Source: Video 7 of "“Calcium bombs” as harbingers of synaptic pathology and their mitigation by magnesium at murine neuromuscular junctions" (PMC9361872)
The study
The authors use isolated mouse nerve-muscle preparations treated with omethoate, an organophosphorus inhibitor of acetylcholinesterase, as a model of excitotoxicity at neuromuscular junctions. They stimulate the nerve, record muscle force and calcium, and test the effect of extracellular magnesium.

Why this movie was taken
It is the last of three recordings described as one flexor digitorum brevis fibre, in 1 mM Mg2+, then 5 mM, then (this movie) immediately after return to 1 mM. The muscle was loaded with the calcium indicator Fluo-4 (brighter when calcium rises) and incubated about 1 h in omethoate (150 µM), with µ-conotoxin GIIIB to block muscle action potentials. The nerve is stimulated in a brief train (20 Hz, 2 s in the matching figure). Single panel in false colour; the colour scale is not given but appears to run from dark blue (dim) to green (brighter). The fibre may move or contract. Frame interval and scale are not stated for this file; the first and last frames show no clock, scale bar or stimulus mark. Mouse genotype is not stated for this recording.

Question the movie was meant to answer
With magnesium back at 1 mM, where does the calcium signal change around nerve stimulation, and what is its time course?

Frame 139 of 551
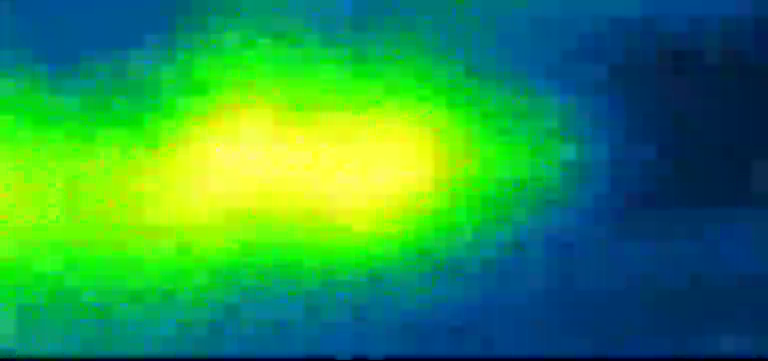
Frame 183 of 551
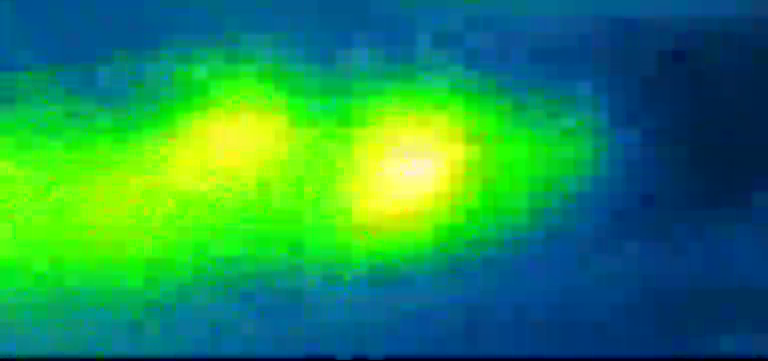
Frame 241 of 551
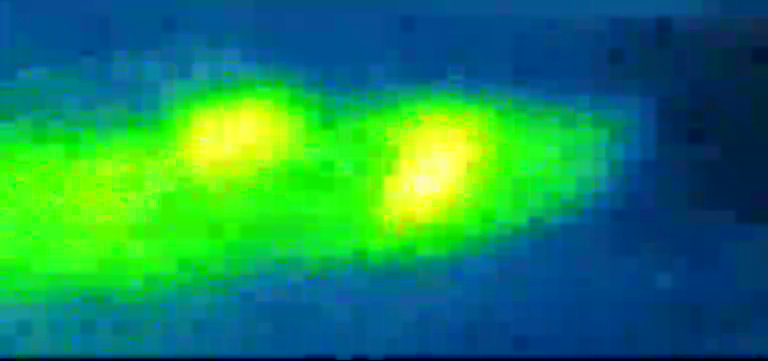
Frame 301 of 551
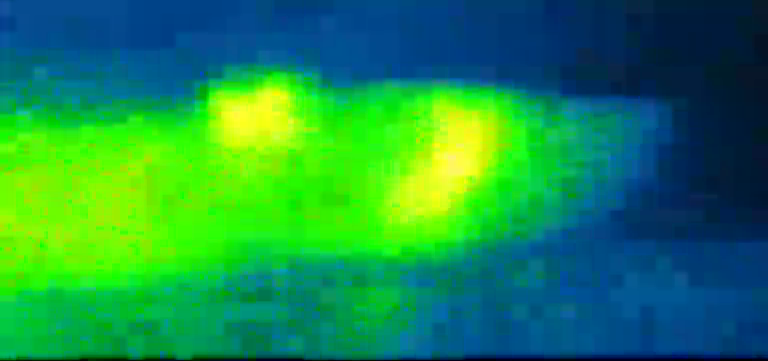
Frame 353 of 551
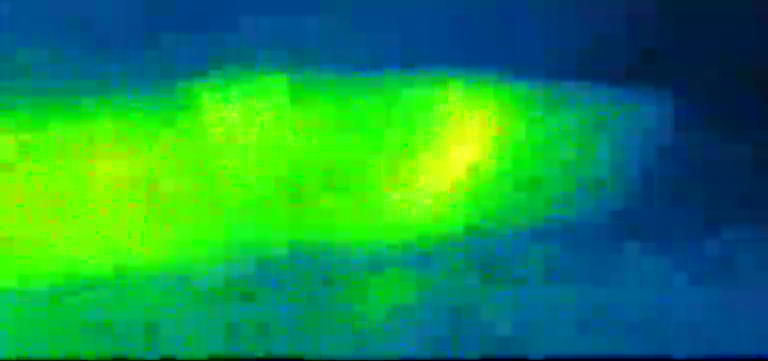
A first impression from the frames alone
One midway calcium maximum splits into two foci with opposite timing: one re-intensifies during the train, the other peaks after it. Seen: the single midway maximum becomes two lobes by about frame 139. The tip-side lobe regains a pale core from about frame 154 while the cytosol around it dims under continuing impulses. The edge focus becomes compact and is brightest at about frames 261-270, after the beat stops near frame 233, then fades by about frame 388. Known: with acetylcholinesterase blocked, acetylcholine can persist, and muscle stores can release calcium through IP3 receptors more slowly than voltage-driven release. Inference: two sites with different delayed sources sit on top of a fading fibre-wide response. Simple decay or general thickening does not explain a rebound while the fibre lengthens. Local contraction knots, focus changes, dye saturation or an overlapping fibre could mimic part of it.

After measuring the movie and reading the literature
One muscle calcium glow splits into two spots
In one muscle fibre with acetylcholine breakdown blocked, a single calcium glow splits into two spots during nerve stimulation in 2 of 3 recordings; the authors already show the second spot and call it unexplained, and its presence before the magnesium wash makes a spot that merely drifted into view during the wash less likely.

What is missing comes first: this is one fibre, with no endplate label, no focus stack, no movement block and no drug, so the cause of the two foci cannot be settled here.

When acetylcholinesterase is blocked, a short burst of nerve impulses leaves calcium high and the muscle contracted at the endplate. In this recording one calcium maximum at frame 90 becomes two lobes by frame 140, and the luma of the valley between them falls from 232 to 157 by frame 260. The tip-side lobe dips to 231 at frame 158 and recovers to 241-242 while the valley dims, so this is not a gain change. Most of that rise is one step near frame 171 in a compressed file. The edge lobe also rises late in the train and has two equal maxima, at 232 and 268, both starting with a step; its wider-box mean does not rise. The authors' own plot has a small bump at frames 250-270. 'Opposite timing' is therefore too strong: the lobes differ mainly in decay.

The paper shows both foci in Figure 6H. Its legend calls the second 'ectopic' and unexplained, perhaps an endplate of another fibre that drifted into the plane.

The other movies add one point. The split occurs in 2 of 3 recordings of this fibre. In Video 5, before the magnesium change, a second focus separates at frames 150-175 and fades by about frame 200. In Video 6 no lasting pair forms, though a shallow dip divides two bright zones. The second focus thus did not first appear with the wash, and in Video 7 it is distinct about 80 frames before the scene shifts. Its rebrightening is in 1 of 2 recordings only.

I infer two parts of one endplate zone (about 50%) over another fibre (25%) or an optical effect of the relaxing contracture (20%). Spacing, roughly 18-24 um, would fit one mouse endplate. Against this, the second focus slid relative to the fibre tip, its beat was near noise, and the tip edge sharpened after the train. A fibre lying beneath in both recordings is not excluded.

The first reader's mechanism is untested, and the Discussion already lists such sources without choosing. What is left as new is small: the earlier split, and a longer-lasting focus that differs between two recordings. Bungarotoxin labelling and a focus stack on a paralysed fibre would show which fibre owns the second focus.

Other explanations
1. Endplate of a different fibre in or near the plane (the authors' suggestion), about 25%.
For: widefield view of a bundle; the scene shifts at train end (upper-right background 41 to 22 between frames 241 and 271; haze appears below); the focus slides relative to the fibre tip.
Against: distinct by frame 150, about 80 frames before that shift; separates from within the one maximum; present in Video 5. This weakens drift during the wash only. A fibre lying beneath in both recordings is not excluded.

2. Optical or mechanical change (fold, thickness, focus) in one source, about 20%.
For: separation and shape change continuously as the fibre lengthens; the edge focus becomes compact while its wide-box mean does not rise; sharpness at the tip edge rose from 4.1-5.9 (frames 200-230) to 6.2-6.4 (254-290), and upper-margin sharpness reached 8.6-9.4 at 308-314; beat amplitude at the foci is near noise, 0.15 and 0.24 against 0.09 and 0.13.
Against: two foci with different decay times; upper-margin sharpness did not rise at the edge maximum itself (6.1 at 224, 5.1-5.7 at 266-272) and lower-margin sharpness fell.

3. Compression or display artefact, under 5% for the split (it is also in Fig. 6H). It is a real limit on exact peak frames: jumps every 30 frames and at 171, 227, 232.

4. Different calcium stores at the two foci: compatible with the best explanation and not distinguished by any test here.

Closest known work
Nearest: PMC9361872 (the source; opened, passages and Discussion read). Same: this recording, the second focus, the post-train bump in one ROI. Left as new: only that the second focus also separates in Video 5, and that the longer-lasting focus differs between the two recordings.

PMC9826304 (opened, passages): donepezil on the FDB preparation gives aftercontractions and sustained endplate calcium. No two foci in one fibre in the passages returned.

PMC7495279 (opened, passages): mouse endplate sizes; used for the spacing argument only.

PMC6026899 (not opened, search abstract): IP3 and ryanodine receptor release in FDB fibres; no anticholinesterase.

Zayas 2007, Zhu 2011, Hong and Chang 1993: cited in papers read, not opened.

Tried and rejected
Global gain or rescaling: rejected, the valley dims while the tip focus brightens. Display clipping in Video 7: near-white pixels almost absent in the frames printed; Video 5 is near white at its peak and cannot be cleared. Sharpening after the train as the cause of the edge peak: mixed result (tip edge sharper, upper margin unchanged at the peak, lower margin softer), so not excluded. Beat at each focus as a test of synaptic drive: near noise at both foci in Video 7, clear between them (1.49 against 0.52); the Video 5 tip-side region did beat (1.11 against 0.49) but only after frame 180, when its focus was fading. Uninformative with compressed colours and movement. Codec steps: found, and they limit exact peak frames. Fibre-tip tracking: threshold-dependent, not used for registration.

